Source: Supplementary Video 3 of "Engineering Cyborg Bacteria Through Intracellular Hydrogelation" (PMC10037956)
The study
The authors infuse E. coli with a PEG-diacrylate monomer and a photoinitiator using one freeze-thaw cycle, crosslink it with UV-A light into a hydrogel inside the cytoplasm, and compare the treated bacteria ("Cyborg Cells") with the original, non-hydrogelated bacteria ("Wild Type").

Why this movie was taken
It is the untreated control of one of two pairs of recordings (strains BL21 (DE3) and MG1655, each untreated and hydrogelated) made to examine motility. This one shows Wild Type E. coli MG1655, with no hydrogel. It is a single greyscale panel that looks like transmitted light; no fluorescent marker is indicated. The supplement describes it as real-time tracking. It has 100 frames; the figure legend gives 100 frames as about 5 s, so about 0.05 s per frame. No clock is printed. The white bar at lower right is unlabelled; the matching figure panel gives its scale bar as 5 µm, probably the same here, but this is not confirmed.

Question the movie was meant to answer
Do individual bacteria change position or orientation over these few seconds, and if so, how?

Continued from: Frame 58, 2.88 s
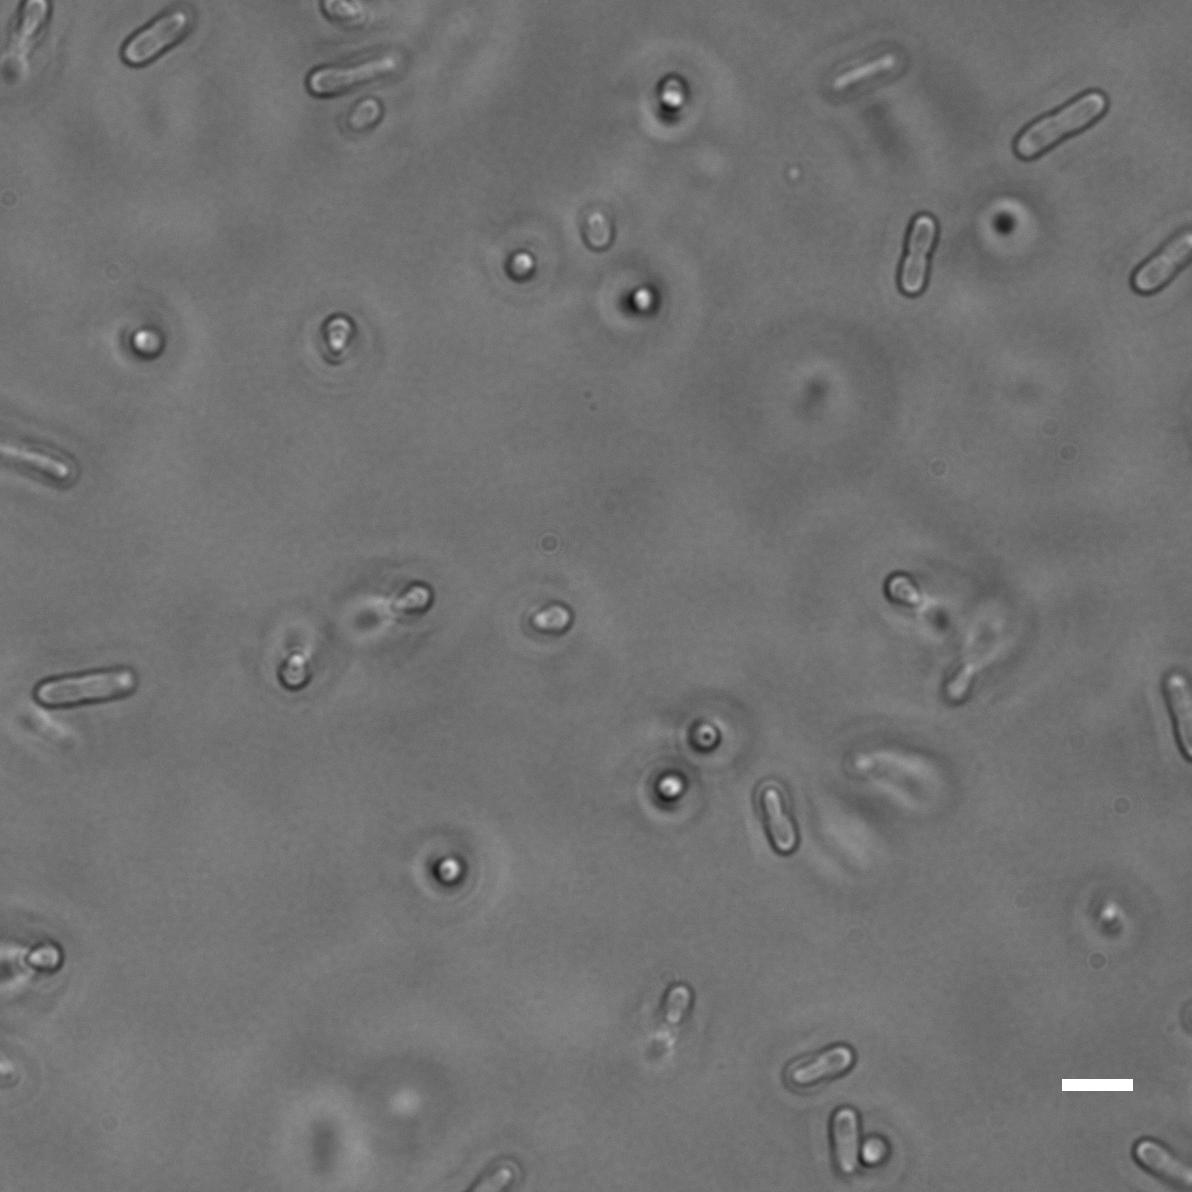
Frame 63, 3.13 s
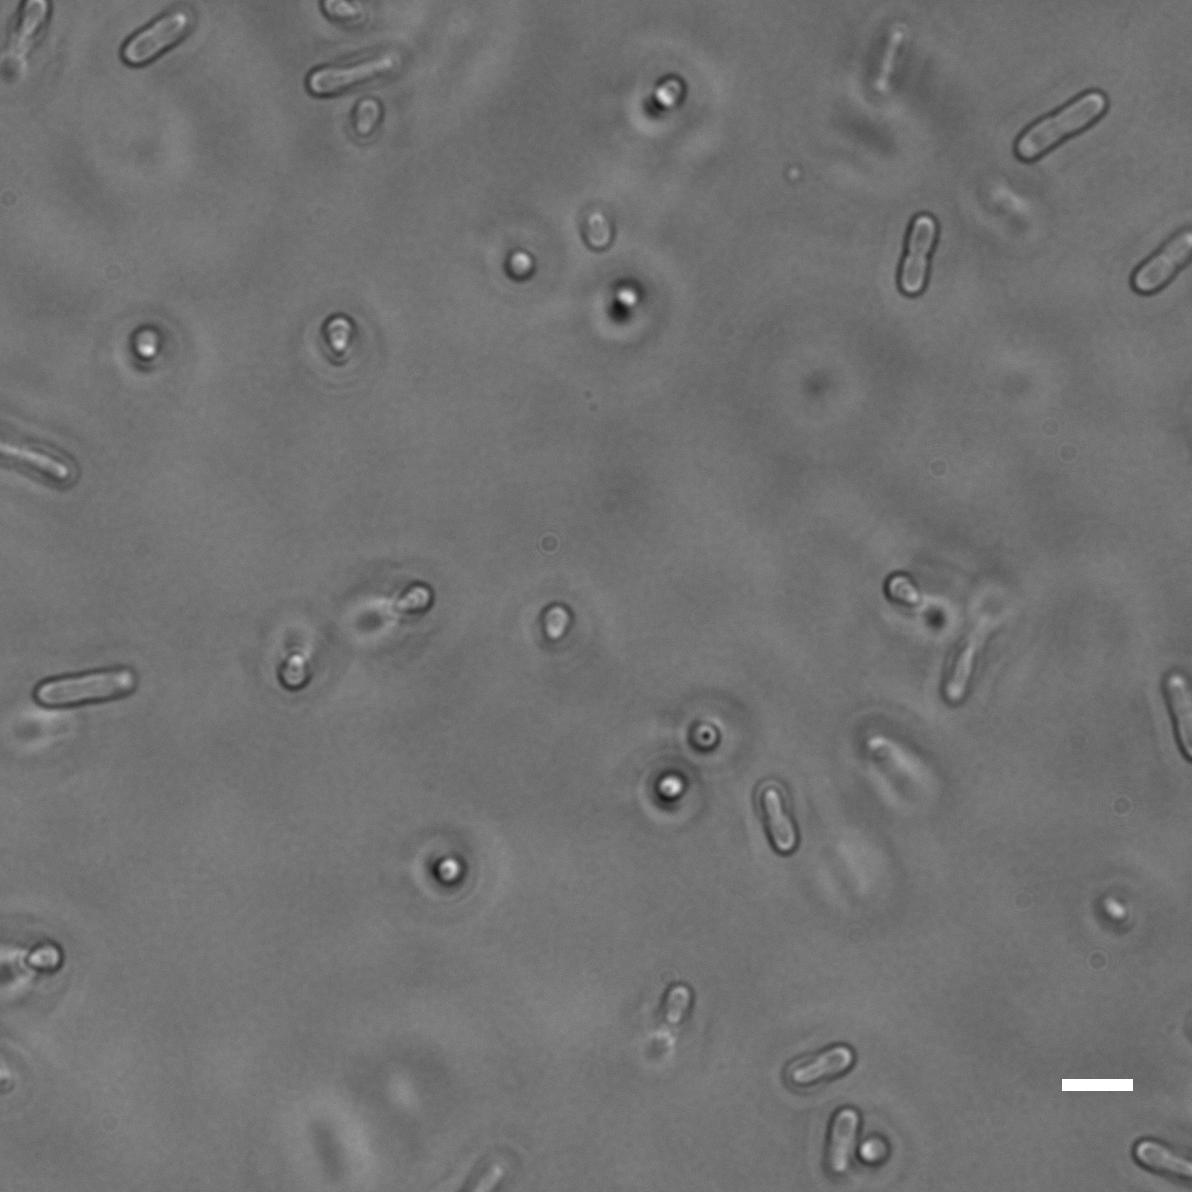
The rod near the top makes a sustained turn, swinging about 50° from near level to nearly upright. It turns in one direction, fastest before 3.03 s, while its visible centre shifts just under 1 µm. Brownian rotation would typically give about 20° in this time for a rod 2–3 µm long and level with the focus, and changing tilt can raise that, so a run of kicks in one direction can account for the turn without flagella.

The cell right of the constricted rod continues to rock in depth. It tips from nearly end-on to an elongated body by 3.03 s, then shortens again, drifting less than a micrometre, which is again no run.

Attached cells still pivot: the mid-field cell leans round by roughly 60–80° about its base, the close-up's lower cell levels from its nearly fixed pole, and the rod beside the bottom end-on cell turns about 10°. Most flat rods hold still.

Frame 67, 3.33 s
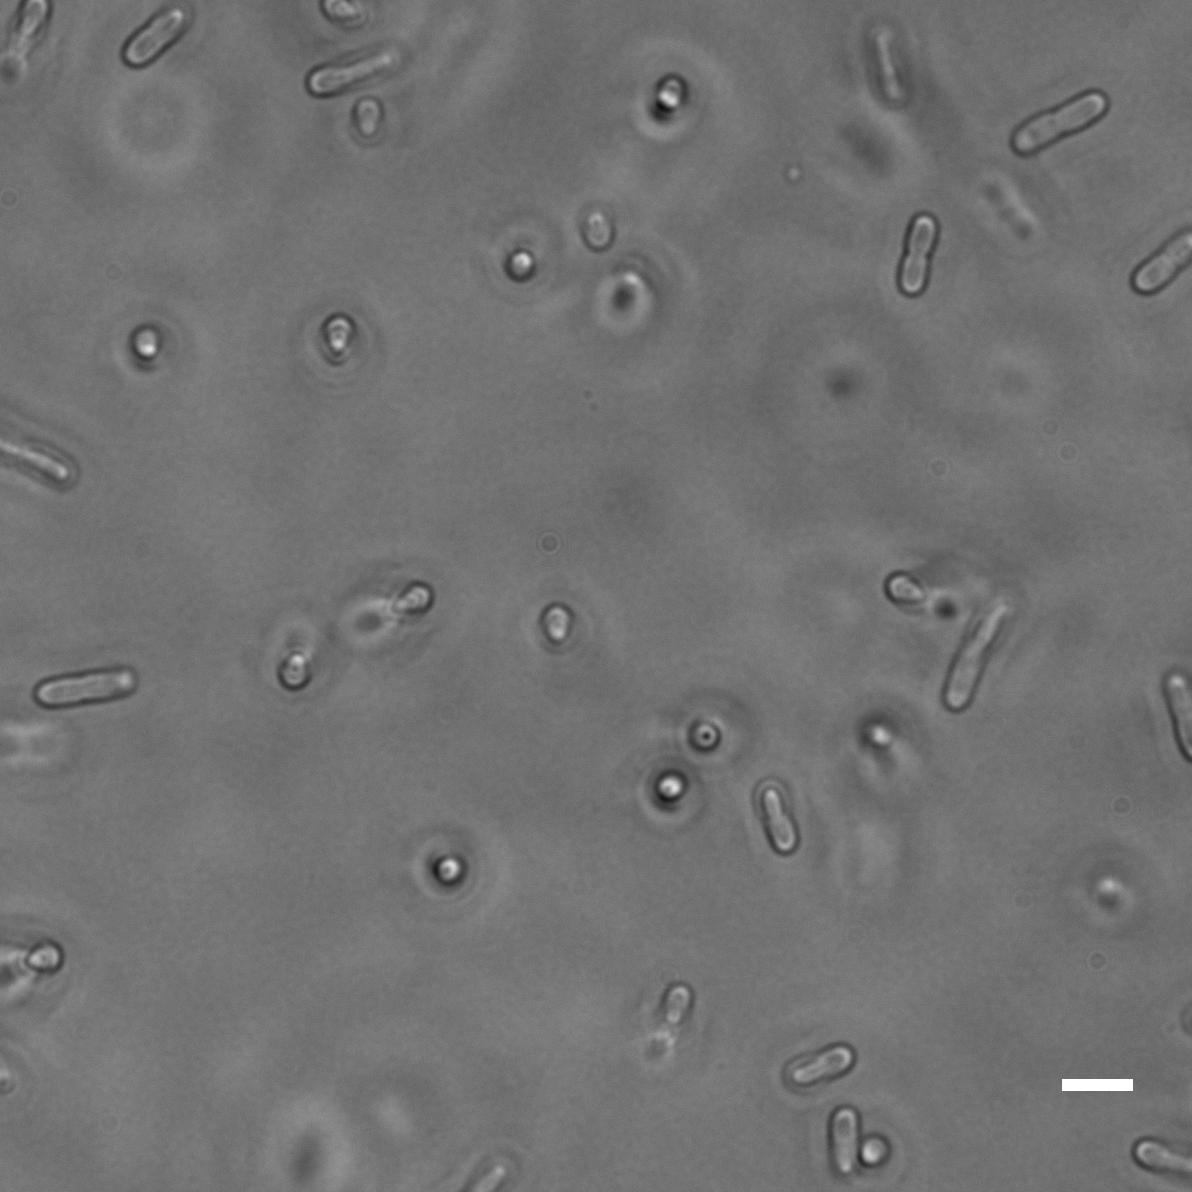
One rod is coming down onto the glass. Beside the close-up's lower tilted cell, a long rod whose lower pole already stays in place brings its far end down toward focus after about 3.23 s with little change in heading, so more of its length probably meets the surface.

Loose cells still turn without travelling. The rod near the top carries its turn about 30° further, passing upright with little sideways drift. One rotational sense has now lasted about 0.4 s; a chance sequence of thermal kicks can do this, so persistence alone does not show torque. The blurred cell right of the constricted upright rod swings roughly 30° in projection, mostly between 3.23 and 3.28 s, where tilt could exaggerate the turn. The blurred rod below the landing one shortens to a nearly end-on spot, and the small lower-right cell defocuses while shifting about half a micrometre.

The waisted rod pivots about 5° around its far pole, consistent with polar attachment. Most other flat rods hold still, and no in-focus cell runs.

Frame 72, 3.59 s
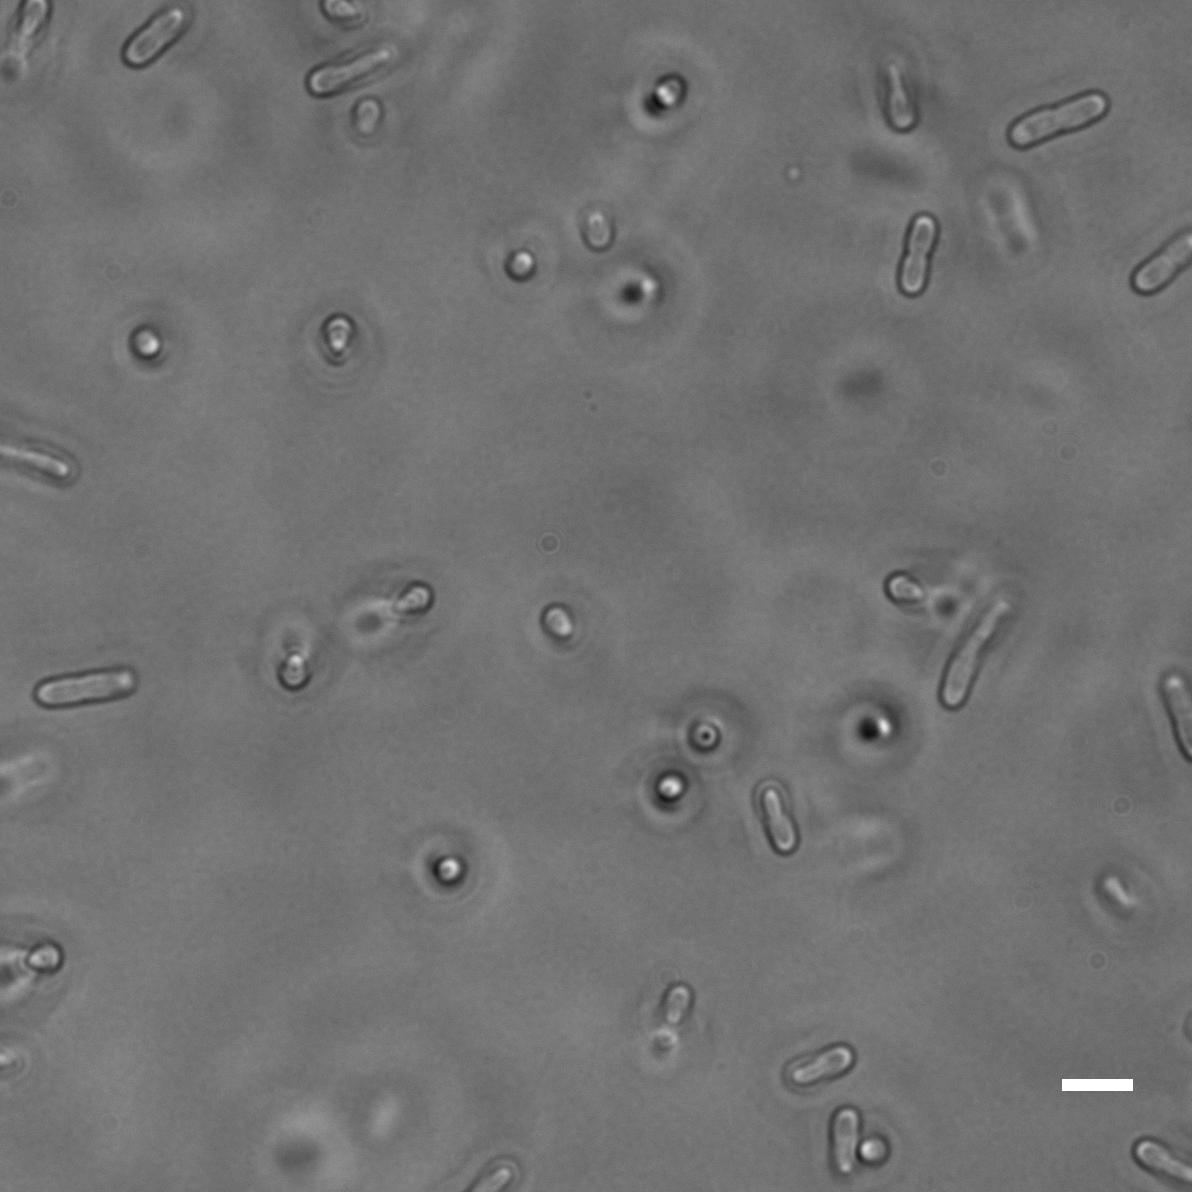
The rod near the top stops turning and shifts lengthwise. Its visible body moves about 0.9 µm toward its lower, sharpening end, mostly after 3.43 s, while its heading only wavers near upright. Diffusion would typically carry it about half a micrometre, and more readily along its axis than across it. That end coming into focus also means tilting could account for part of the shift. The movement is therefore within reach of Brownian drift and does not identify thrust.

The heavily blurred rod beside the end-on pair appears to swing from upright to nearly level with little travel, though it is too far out of focus to separate turning from tipping. The small lower-right cell opens from a spot into a short rod, as if levelling.

The waisted rod pivots about 6° around its far pole, and the mid-field cell swings over its base in the last 0.05 s, again consistent with polar attachment. Most flat rods hold still; no in-focus cell runs.

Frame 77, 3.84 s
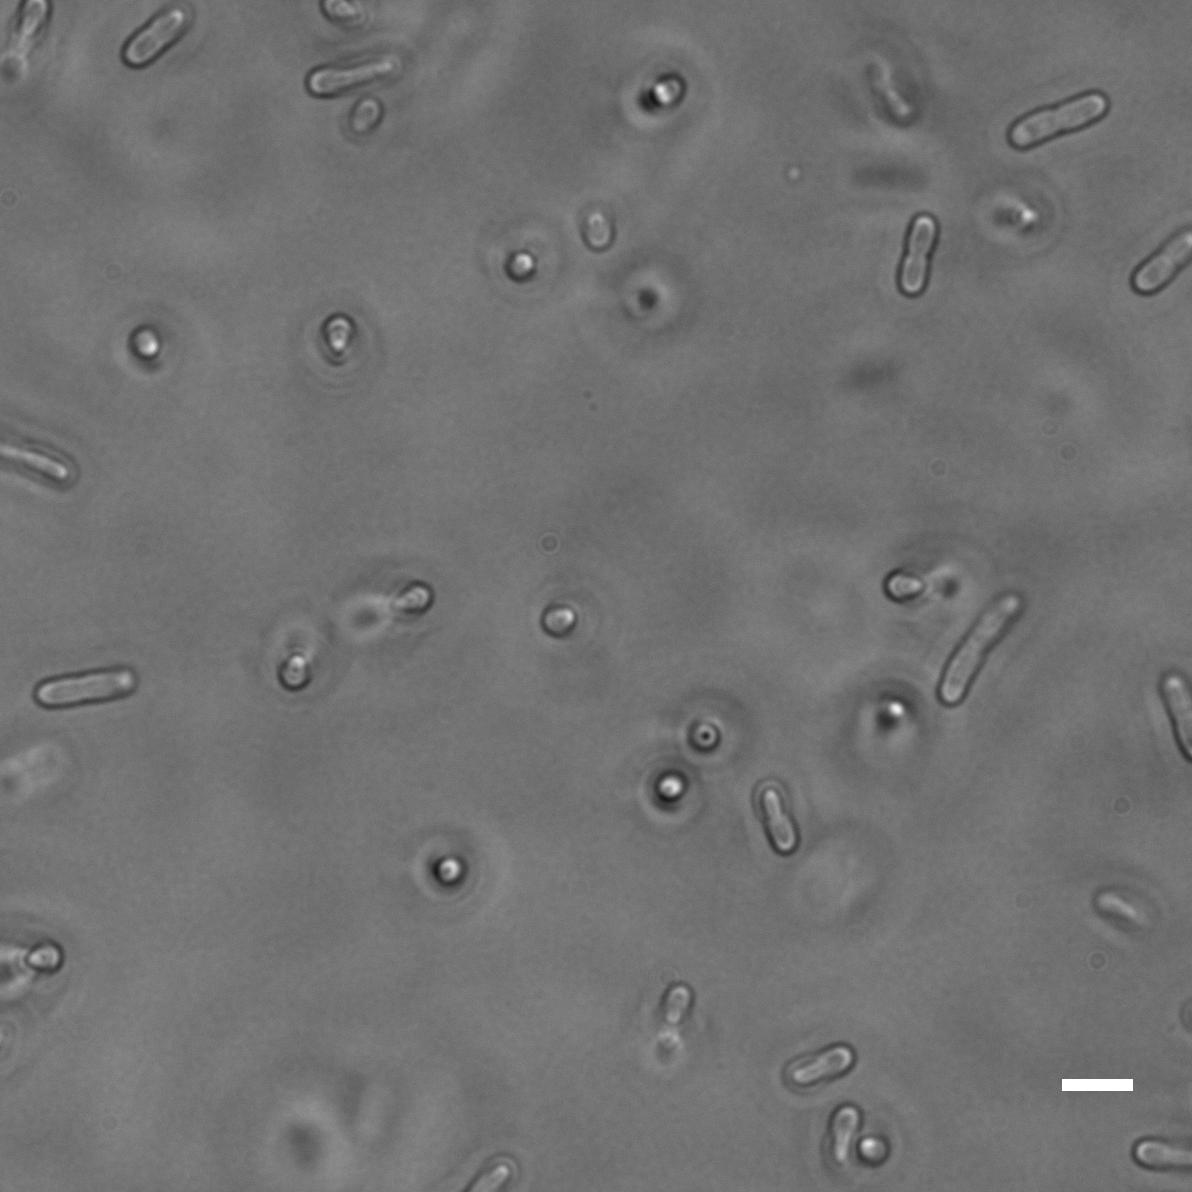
The long rod in the close-up now lies flat. Its far end comes into sharp focus by about 3.69 s while its near pole barely moves, so a cell held by one pole has probably settled along the glass.

The rod near the top shifts no further along its axis. It stays within about half a micrometre of its place, wavers near upright, then leans roughly 15–20° further after 3.74 s as it loses focus, as expected from thermal rocking in depth. The cell right of the constricted rod similarly tips from an elongated body to a compact, nearly end-on spot, again without a run.

Other attached cells show how one bound pole leaves the rest of the body free. The upper-left rod pivots about 10°, the lower-right rod swings some 25° toward level, and the rod beside the bottom end-on cell tips its lower end out of focus, each around a nearly fixed pole. Brownian motion against a flexible contact could produce these partial swings. Most other flat rods stay still.

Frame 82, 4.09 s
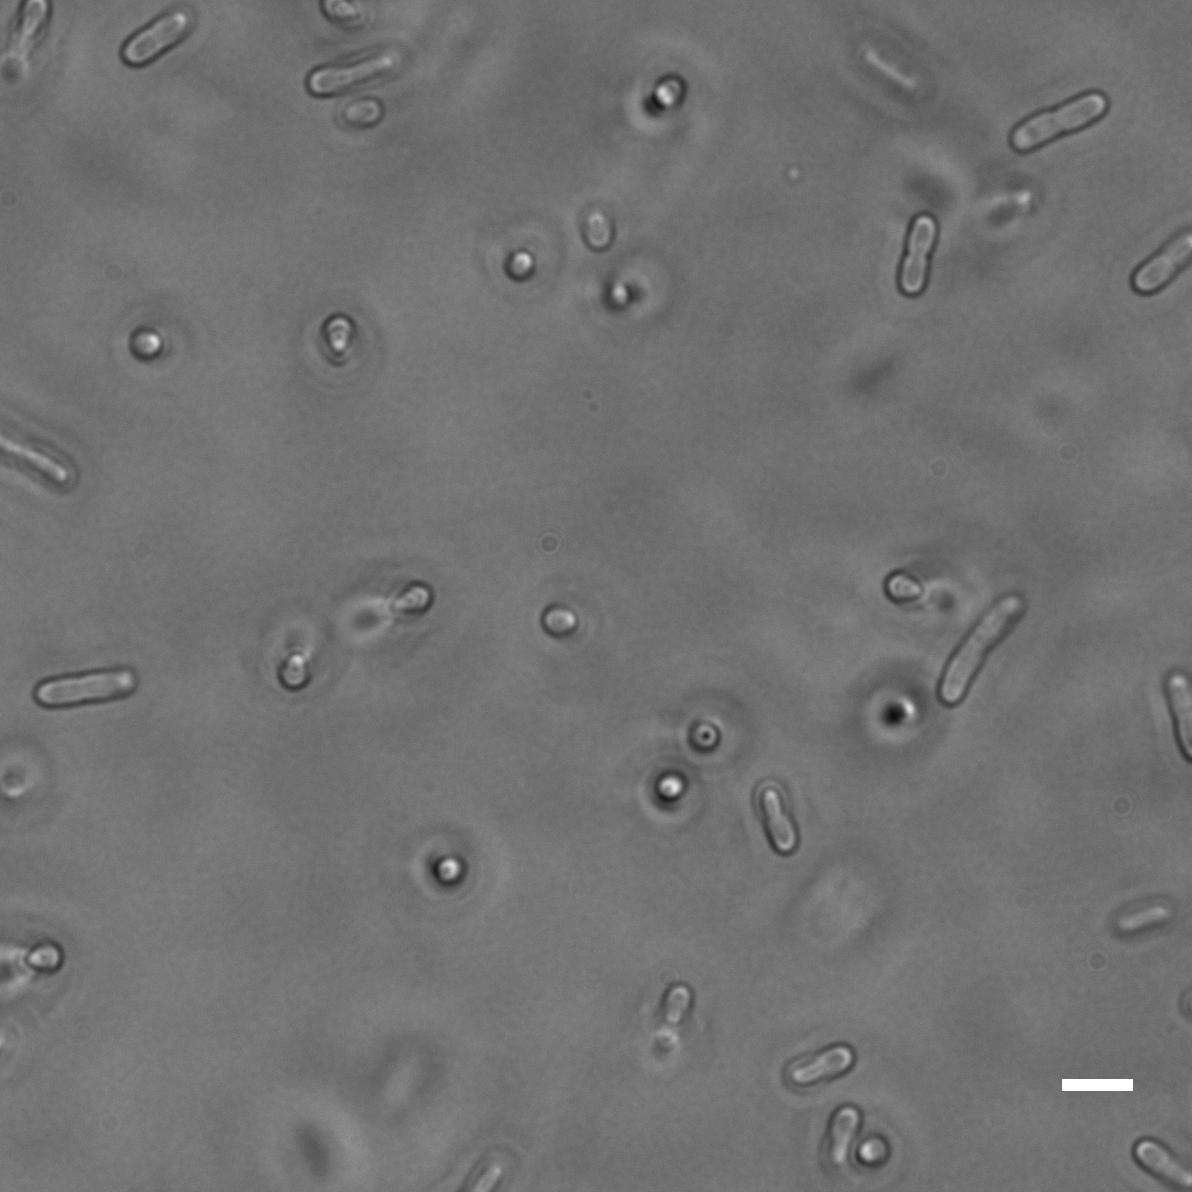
The short lower-right cell makes one of the fastest turns in the recording. It levels into focus and swings roughly 50–55° between 3.89 and 3.99 s, about half of it in the single step after 3.94 s, then eases back slightly. Brownian rotation of a rod about 2 µm long typically gives 10° per step and 14° in 0.1 s, so this turn is well above the usual, but the cell is still levelling at the start, which enlarges the apparent swing. Its centre moves about half a micrometre, as diffusion would allow. Uncoordinated flagella are possible; a single event cannot separate them from a rare thermal swing.

The rod near the top wavers, then swings some 15–20° back toward level in the last 0.05 s, again without travelling. The dark cell left of the constricted rod shifts about 0.7 µm as it comes nearer to focus, so its displacement is ambiguous.

Polar attachment still allows wide swings: the rod at the lower-right edge reverses its last swing by about 30° around its fixed pole, and the left-edge rod turns about 10°. Most other flat rods stay still.

